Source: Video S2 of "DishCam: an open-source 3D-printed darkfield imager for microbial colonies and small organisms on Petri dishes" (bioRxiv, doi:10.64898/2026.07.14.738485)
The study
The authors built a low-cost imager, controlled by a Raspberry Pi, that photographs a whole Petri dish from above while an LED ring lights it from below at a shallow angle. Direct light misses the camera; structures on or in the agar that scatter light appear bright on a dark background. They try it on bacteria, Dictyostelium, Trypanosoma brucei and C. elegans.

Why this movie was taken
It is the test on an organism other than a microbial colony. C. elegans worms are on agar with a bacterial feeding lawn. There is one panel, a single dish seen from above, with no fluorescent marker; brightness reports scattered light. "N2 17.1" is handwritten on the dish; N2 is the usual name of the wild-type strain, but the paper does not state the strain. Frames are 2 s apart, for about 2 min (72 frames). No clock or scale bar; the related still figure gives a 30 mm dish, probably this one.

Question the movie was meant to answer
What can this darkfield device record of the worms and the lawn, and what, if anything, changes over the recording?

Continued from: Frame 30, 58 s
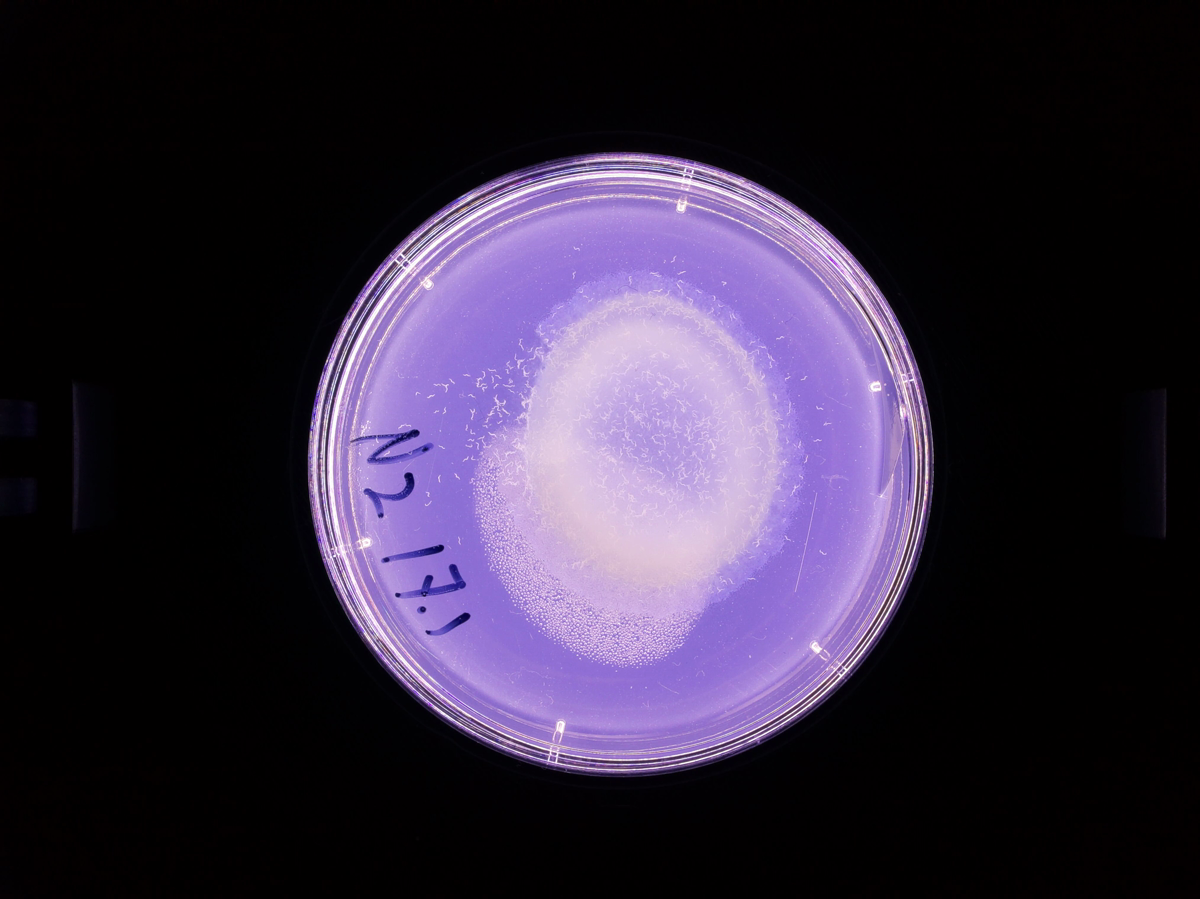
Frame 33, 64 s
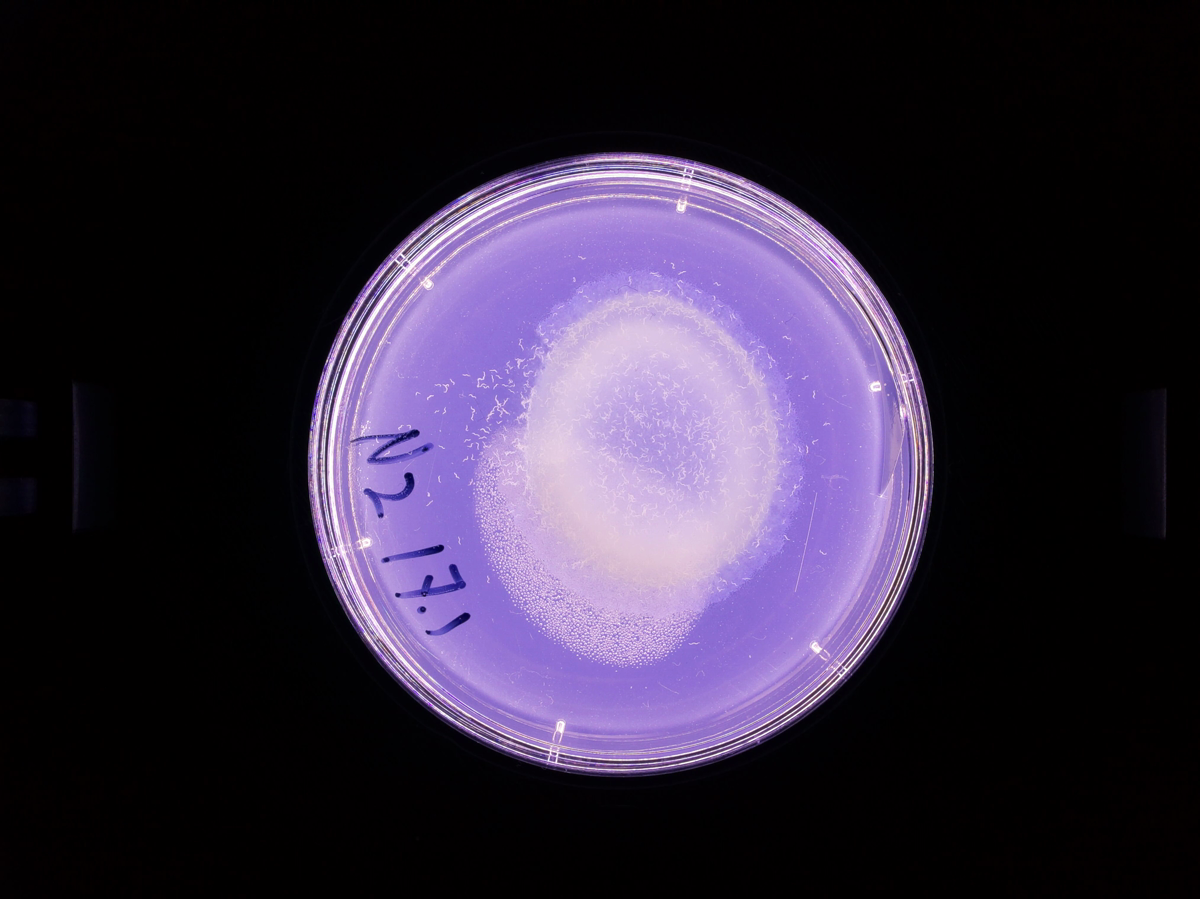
The population keeps crawling without a shared direction, and the two runners near the food now part ways. One continues toward the scalloped fringe, about 0.5 mm in 6 s on the assumed scale, or 0.08 mm/s. The other stops short of the fringe, curves round on bare agar and heads off again at 0.12 mm/s. A worm guided simply to food would be expected to enter it, so its loop fits undirected search better, although a food cue too weak to hold its course is possible. A new run also begins on the far side of the beaded patch, where a worm emerges and crawls outward about 0.7 mm.

The sparse worms beside the "2" shift slightly and rebend but stay near their places, so dwelling or short back-and-forth movement remains the better reading there. In the loose group, the star-like knot lasts throughout while some arms change shape. Chance contact in a crowd would explain this. If the label does mean the N2 strain, social clumping is less likely, because N2 carries alleles that make it feed alone rather than in groups [PMC6224195]. The lawn shows no detectable grazing or growth.

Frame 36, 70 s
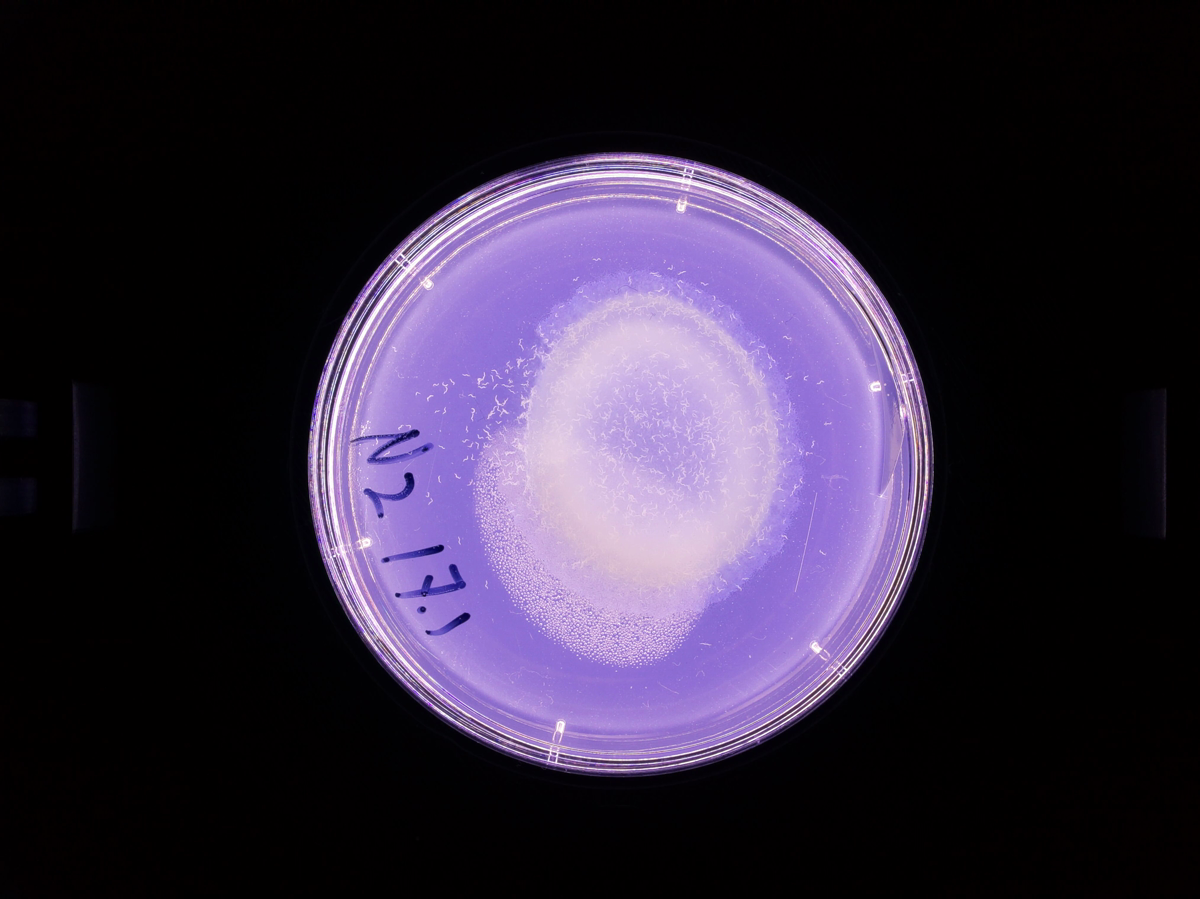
The worms still crawl individually, and mobile animals are not confined to the far side of the lawn. Near the dish wall on the label side, a small isolated worm advances step by step away from the wall, covering about 0.4 mm in 6 s on the assumed scale, or roughly 0.07 mm/s. Steady progress fits a short forward run, driven by bends travelling along the body. Its path leads broadly inward, but one short track cannot separate food attraction from undirected search. Other runners argue for search: the worm that had been approaching the fringe now crawls alongside it at 0.12 mm/s without entering, and two more are moving outward.

The worms beside the "2" rebend yet stay near their places. This difference between neighbours on similar agar suggests differences in behavioural state, though developmental stage or health could contribute.

In the loose group, the star-like knot persists in the same place while its arms change shape. Its longer life makes a fleeting collision less likely, but slow-moving worms entangled by chance would also give it. The lawn shows no detectable grazing or growth.

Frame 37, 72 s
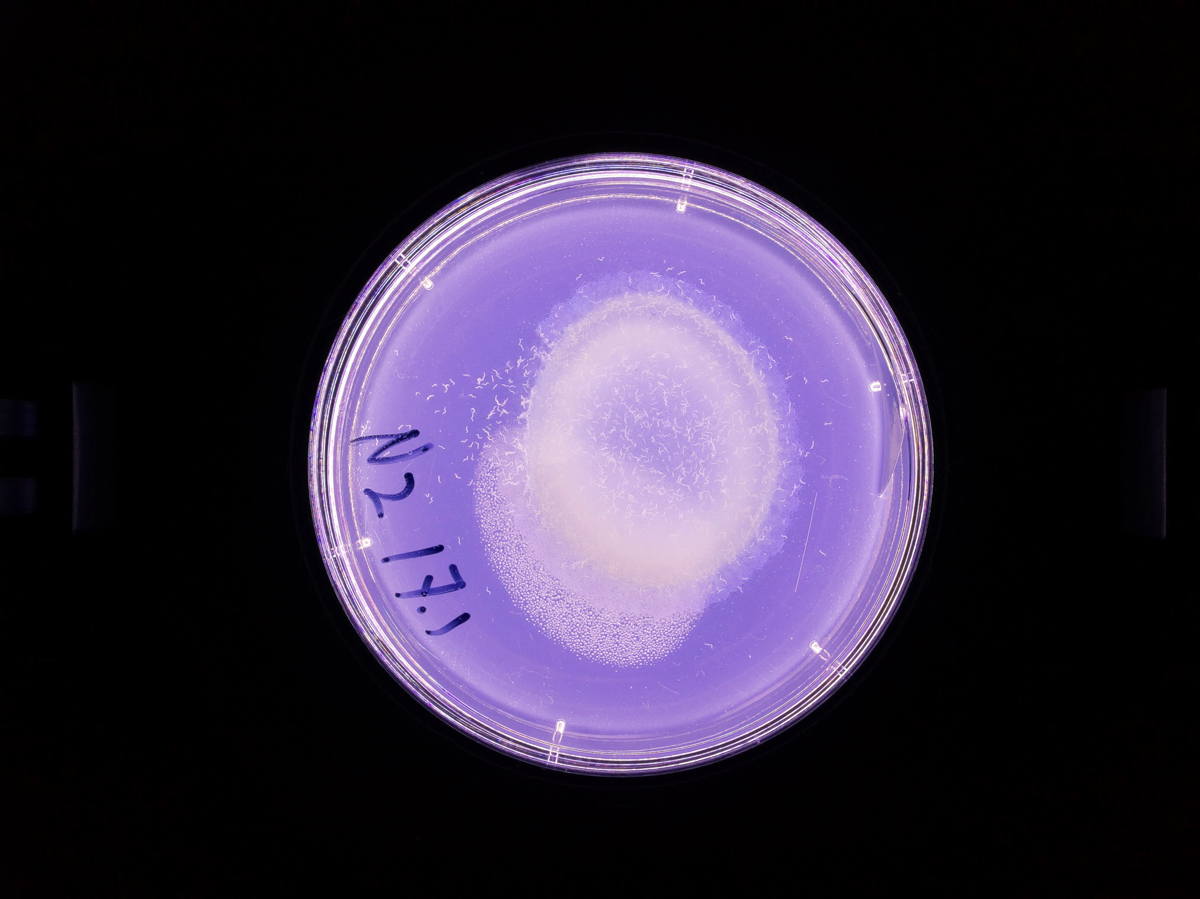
The worms keep crawling individually, and over these 2 s the small animal near the dish wall on the label side continues its inward run. It advances about a third of a body length, close to 0.15-0.2 mm on the assumed scale. That matches its earlier pace near 0.08 mm/s and extends the run to about 8 s without a visible reversal, so forward crawling is the likeliest reading. What steers it is still unknown.

Another isolated worm, beside the beaded patch near the "17.1", also appears to slide along the patch edge by roughly half a body length. Low net travel between label and patch therefore does not apply to every animal there: the worms beside the "2" again only rebend in place. Neighbouring animals probably differ in behavioural state.

The star-like knot holds its place while its arms flex slightly, so its worms are active but make little progress. The lawn shows no detectable grazing or growth.

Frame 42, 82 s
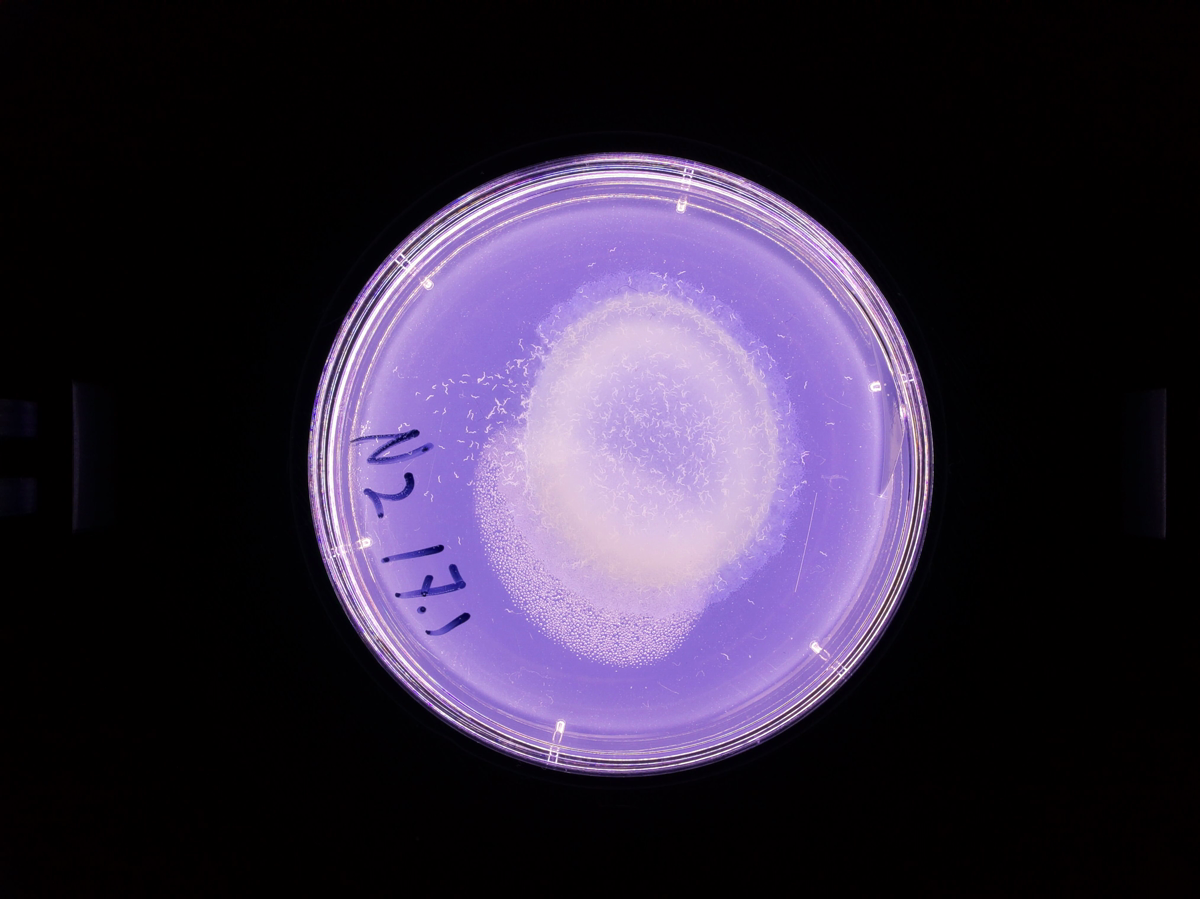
The worms keep rebending and crawling individually, and 10 s of this activity leaves the population where it was. In the loose group, neighbours change their curves and orientations from frame to frame, yet the group gains no ground toward the lawn or the dish wall. Its star-like knot stays in place with altered arms, so at least some of these animals are active while making little headway. Local turning and reversing would cancel out displacement in this way, though contact between crowded bodies may also hinder them.

The sparse worms beside the "2" again stay close to their places. The worm by the patch near the "17.1", by contrast, turns its slide into a steady run: it follows the patch edge for about 1.3 mm in 10 s on the assumed scale, 0.13 mm/s, and is reaching the beads by the end. Running and staying put therefore occur on neighbouring agar at the same moment, which points to differences between the animals more than between their surroundings.

The lawn shows no detectable grazing or growth.

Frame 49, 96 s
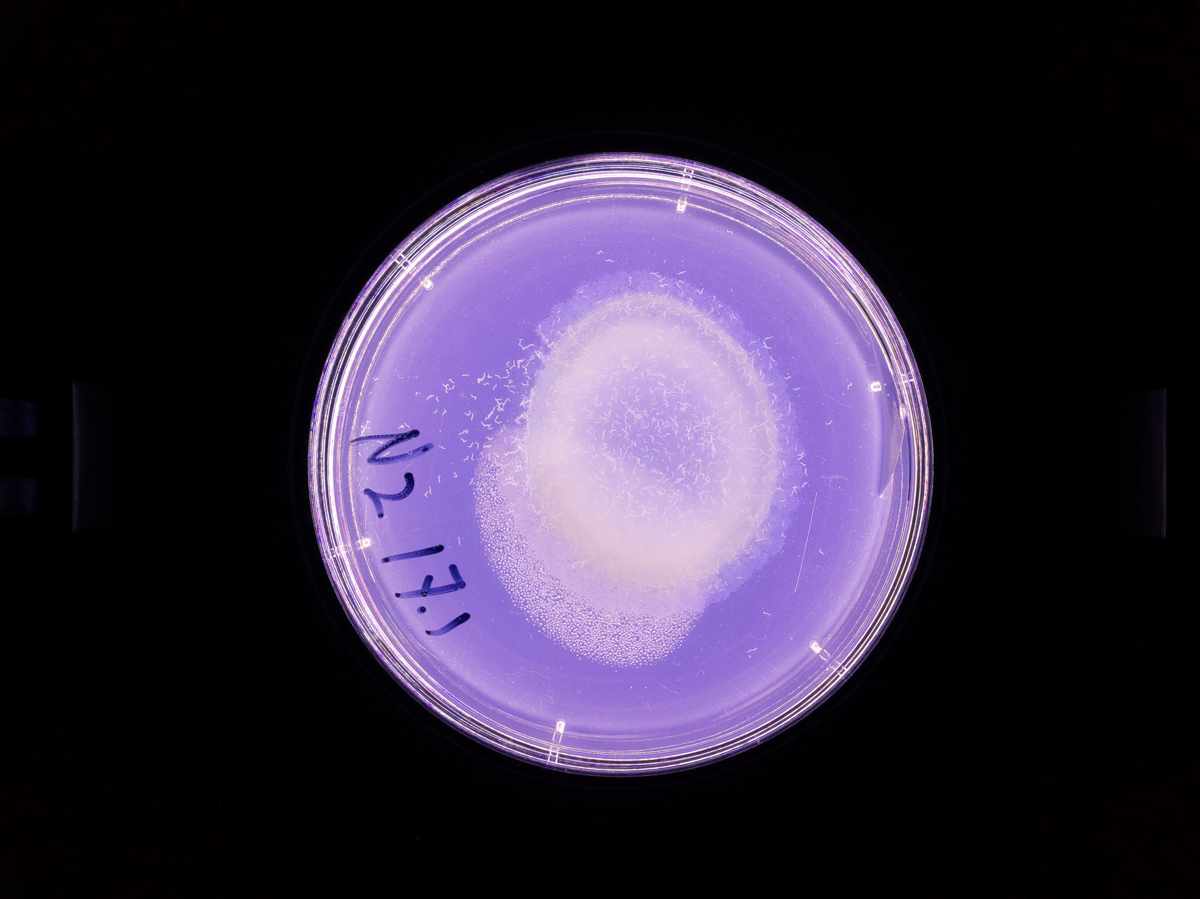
The worms keep crawling without moving as a population, and the slow animals beside the "2" stay slow. Over 14 s they remain within about a body length of their places, with small changes of curve. At 0.08 mm/s each would have travelled about 1.1 mm, roughly two body lengths, so a steady run can be excluded for them. Together with the earlier notes, their low net travel has lasted nearly a minute, too long for one ordinary reversal. Repeated short forward-and-back bouts or dwelling fit better, perhaps on bacteria too thin to see. Moulting larvae also become sluggish, but this movie cannot show moulting. Meanwhile the worm that left the beaded patch runs on over bare agar, about 1.3 mm at 0.09 mm/s on the assumed scale, while the label-side runner swings back toward the dish wall.

In the loose group, bodies again take up new curves and spacings, while the group stays outside the lawn. Its star-like knot begins to loosen as one body curls at its middle and another slips free, so its members were not permanently stuck. The lack of drift still shows no collective response to food. The lawn shows no detectable grazing or growth.

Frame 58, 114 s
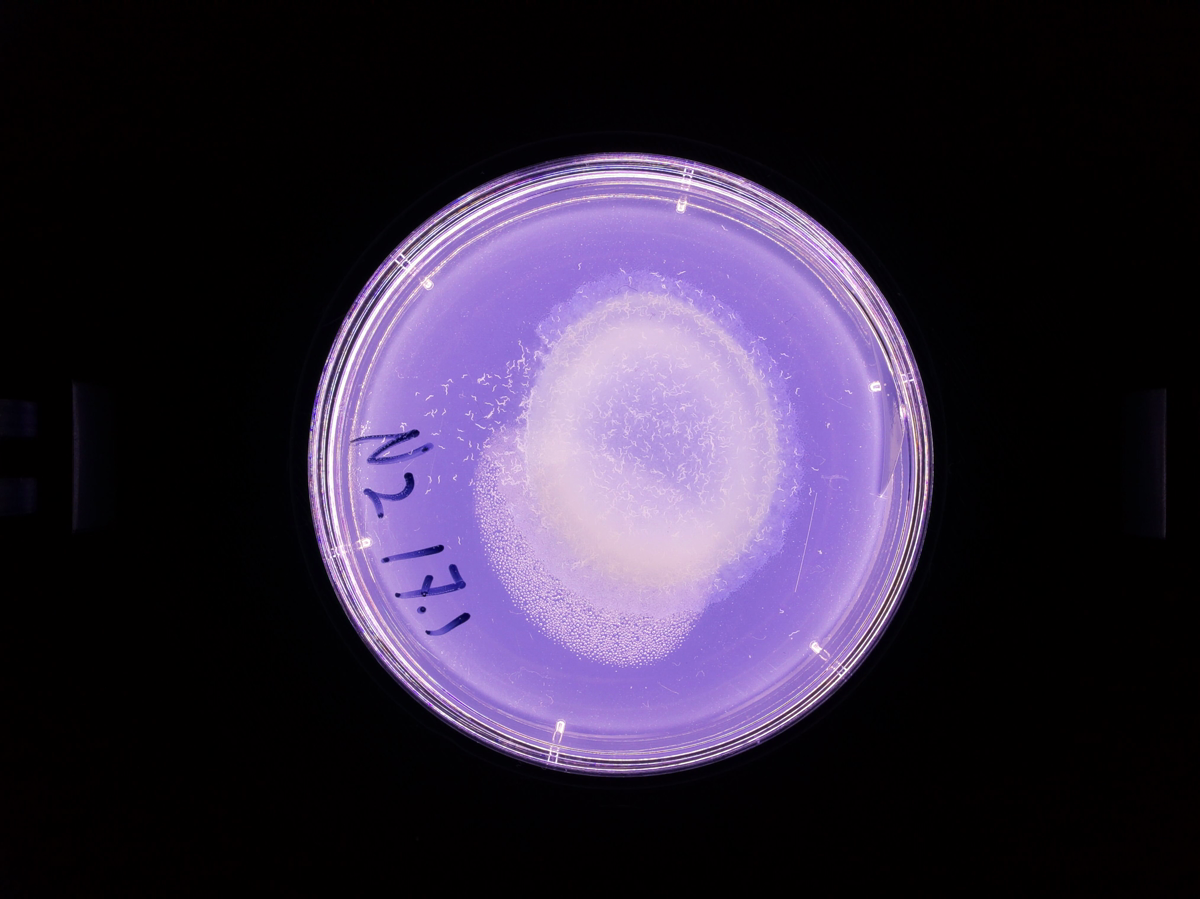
The worms keep crawling individually, and 18 s of movement rearranges animals without shifting the population. The worm that emerged from the beaded patch keeps crawling away from lawn and patch, about 2 mm on the assumed scale at 0.12 mm/s, and is nearing the dish wall. It can be followed step by step, so this is a sustained outward run, now lasting nearly a minute, against a general pull toward the food. In other work, worms taken off food can hold a direction for many minutes, which would favour dispersal [PMC3818405]. On the far side, the animal nearest the wall only turns locally.

One of the pair beside the "2" edges away from its partner by about a body length, near 0.03 mm/s, while the others still lie near their places. In the loose group, the star-like knot comes apart into shorter groupings, though some bodies still touch. Its breaking up fits temporary entanglement better than stable clumping. The group as a whole keeps the same bounds, consistent with local turning and reversing. Worms remain plentiful in the thin lawn centre, and the lawn shows no detectable grazing or growth.

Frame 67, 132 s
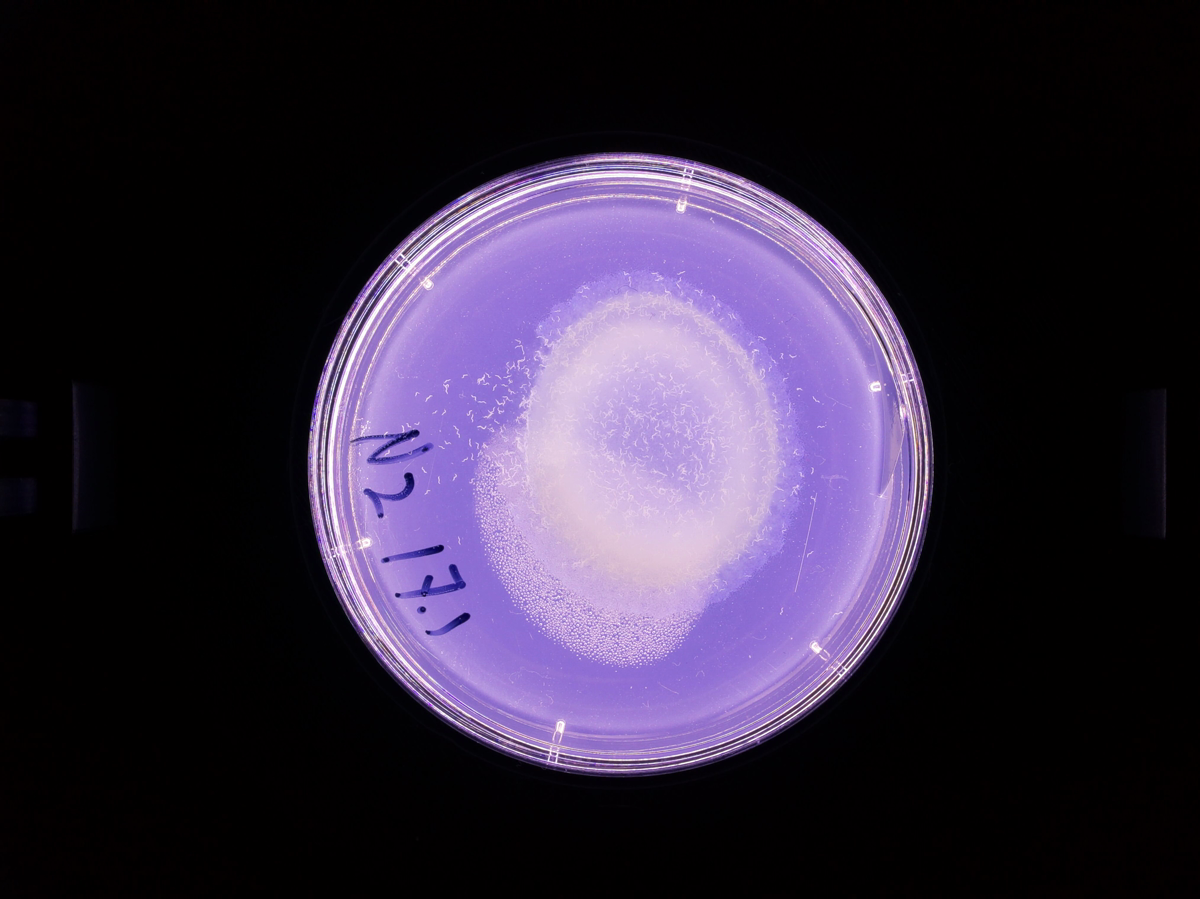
The worms keep bending and crawling individually, but another 18 s of activity leaves the population's distribution essentially unchanged. Several isolated animals run in different directions. The worm that left the beaded patch reaches the edge of the agar by the dish wall, adding about 2.3 mm at 0.13 mm/s on the assumed scale. On the far side, the animal that had been turning near the wall heads back toward the lawn for about 1.6 mm, and a worm on the label side of the loose group makes a curved run of similar length at 0.09 mm/s. Opposite runs would largely cancel out, which helps explain why the population neither gathers nor spreads.

In the loose group, bodies otherwise take up new curves and spacings within the same bounds. One animal beside the "2" goes on drifting slowly away from its old partner, about a body length more, while the rest remain near their places.

The lawn keeps its outline and thickness pattern, with worms still plentiful in its thin centre. This does not mean they are not eating: pharyngeal pumping is too small to resolve here, and small worms probably remove too little in about two minutes to alter scattering. Bacterial growth on plates is likewise usually visible only over hours. At this timescale the movie therefore reports locomotion, not feeding or lawn growth.

